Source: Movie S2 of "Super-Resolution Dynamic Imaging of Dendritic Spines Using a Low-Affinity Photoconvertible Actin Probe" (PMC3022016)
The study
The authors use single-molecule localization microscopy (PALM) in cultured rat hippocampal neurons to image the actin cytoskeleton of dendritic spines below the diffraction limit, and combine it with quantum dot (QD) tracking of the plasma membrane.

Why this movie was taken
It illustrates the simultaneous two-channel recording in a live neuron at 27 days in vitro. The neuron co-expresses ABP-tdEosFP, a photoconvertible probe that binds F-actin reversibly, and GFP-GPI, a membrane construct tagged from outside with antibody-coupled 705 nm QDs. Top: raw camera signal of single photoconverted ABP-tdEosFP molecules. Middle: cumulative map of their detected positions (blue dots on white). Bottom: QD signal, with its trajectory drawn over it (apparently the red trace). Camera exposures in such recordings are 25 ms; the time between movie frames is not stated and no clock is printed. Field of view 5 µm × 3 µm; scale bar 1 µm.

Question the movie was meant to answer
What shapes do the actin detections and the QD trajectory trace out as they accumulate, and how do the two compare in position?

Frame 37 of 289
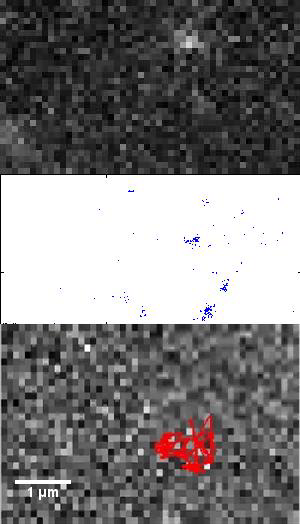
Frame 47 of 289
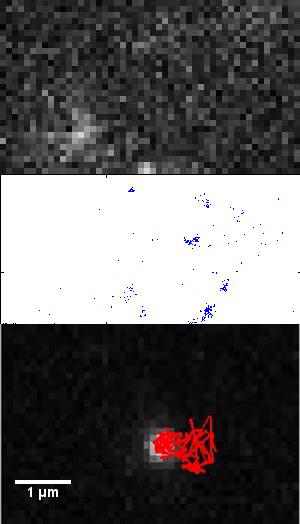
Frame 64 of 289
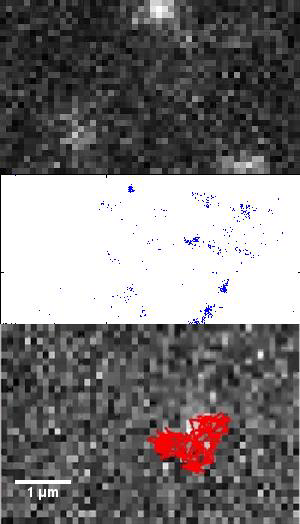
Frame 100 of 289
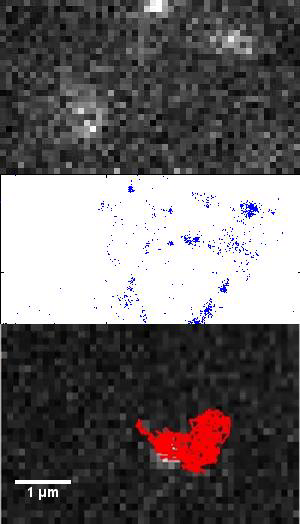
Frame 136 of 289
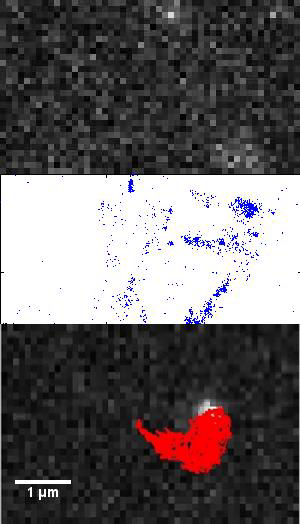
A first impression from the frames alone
Broad probe signals are repeatedly drawn out along one diagonal, suggesting a hidden elongated actin or neck-like compartment. In the frames, the broad signal in this region is repeatedly elongated along the same diagonal (down and outward): clearly at 17, 107 and 289, more faintly at 75, 99, 100 and 247. Out-of-focus single molecules should look round or randomly shaped, so a shared axis suggests probe moving in, or several probes bound along, a narrow process such as a spine neck, a dendrite edge or a tilted actin bundle. The detection map's oblique strand runs along the opposite diagonal, so as displayed the map shows no obvious counterpart. The fitting routine may have discarded these broad signals, leaving a real structure out of the map. My notes treated them only as mobile or out-of-focus probe.

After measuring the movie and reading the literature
Stretched actin blurs often fit two overlapping spots
A blurry patch of actin-probe signal that sometimes looks stretched along one diagonal is a small persistent structure, and in 27 of 49 stretched events tested the shape fits two overlapping spots better than one drawn-out spot, while 5 fit one drawn-out spot and 17 are undecided.

Two tests that the claim needs could not be run: no other movie has raw exposures, and there are no bead or depth data. Tilt, identity and probe movement are therefore untested.

The reader noticed that blurry actin-probe signals in the lower left of the raw panel are stretched down and to the right. Four of the seven cited frames (17, 107, 247, 289) are clearly so, at 43-54 degrees; 75 and 100 are weaker, and 99 does not support it. Over the whole movie the bias is small. Of 46 stretched signals, 18 lie within 22.5 degrees of the axis and 28 do not; without the cited frames it is 15 of 42, against 25% by chance. Two other methods gave weaker or different results. Four control regions show no shared axis.

The patch is persistent: its time average, leaving out the cited frames, is elongated at 49 degrees, though the axis varies between quarters of the movie. I asked whether each stretched signal is one drawn-out spot or two overlapping ones. Of 49 events, 27 favour two, 5 favour one and 17 are undecided; the test was right or undecided in all 80 simulated images. Pairs of peaks in one frame are aligned no more than random pairs of positions from this patch. Probes lit together on one elongated object would therefore suffice. Against this, only 18 of 46 stretched signals show separate peaks, and single-peak ones keep a weak bias. One molecule pausing in two places would look the same.

Spots are wider at the upper-left end, also in single-peak frames. A structure sloping out of focus would do this, but the gradient is steepest at 80 degrees rather than along the patch, and two of four other regions have gradients. At about 0.5 by 0.65 um it looks more like a spine head or stub than a thin neck; that is inference.

The map shows the patch sparsely, in the best of eight orientations. It has about 0.5-0.8 dots per raw peak against 3.3-5.0 elsewhere. But sharp spots are as common in the patch as elsewhere (52 against 42 and 53), so discarding of broad signals does not explain this. Map and raw frames could not be matched in time.

The paper states a slice of about 500 nm and its choice of in-plane spines, and fits separated spots. Figs 1, 2, 4, 5 and S1 show no raw frames of this patch. Blur and undetected molecules are known. This is an ordinary case in one patch of one movie.

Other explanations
Probe moving along a narrow process within an exposure: FOR, 5 of 49 events fit one ellipse and 17 are undecided; weak axis bias in single-maximum events. AGAINST, 27 of 49 fit two spots; the patch is about 0.5 x 0.65 um FWHM (inference from sd 2.1 x 2.6 px), blunt rather than neck-like. About 0.2.
Optical aberration: AGAINST as sole cause, 4 of 4 other regions lack the axis; FOR, sharp fitted spots elsewhere prefer about 18 deg. No bead data. About 0.05.
No real axis, shapes picked by eye: AGAINST, alignment survives removal of the cited frames; FOR, weak and method-dependent. About 0.07; selection exaggerated its strength.
Mirrored map with the oblique strand as counterpart: AGAINST, the unflipped map correlates best of eight orientations (r=0.63, next 0.56), placing the patch on a sparse column near map x=123, y=117. Registration is imperfect: bar and strand do not sit exactly on raw clusters, and time-locking failed. About 0.03.

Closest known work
Nearest opened: PMC3022016 (source): 500 nm slice, fitting of separated spots, choice of in-plane spines; the same limits, without this patch.
PMC3343014 (opened, passages): movement during an exposure blurs molecules, lowers peak amplitude and can exclude fast ones; simulated bounded spines give inward-biased maps. Same concern; differs, no stretched patch, two-spot test or focus gradient.
PMC2771285 (opened, passages): EosFP-actin tracking, some molecules blurred in thicker cell regions and diffusing actin undetected; no orientation analysis.
PMC6760159 (search abstract only, not opened): overlapping emitter images form clusters and need multi-emitter fitting.
PMC4072926 (search abstract only, not opened): counting errors in localization microscopy.
Left as new: only the measurement of this one patch in one movie.

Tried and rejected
Time-locking new map dots to raw events over lags, flips and scales: no convincing peak. Mirrored or rotated maps: lower correlation. First low-threshold segmentation merged or dropped most cited frames; replaced by a peak-relative threshold tested on simulated blobs. My first claim that most stretched signals contain separate maxima: 18 of 46, so withdrawn. Loss of broad spots as the reason for the sparse map: not supported by the sharp-spot counts. Components: after a first one elongated along the diagonal (20% of variance), the second (7%) sets upper-left against lower-right, which suggests partly independent signals.

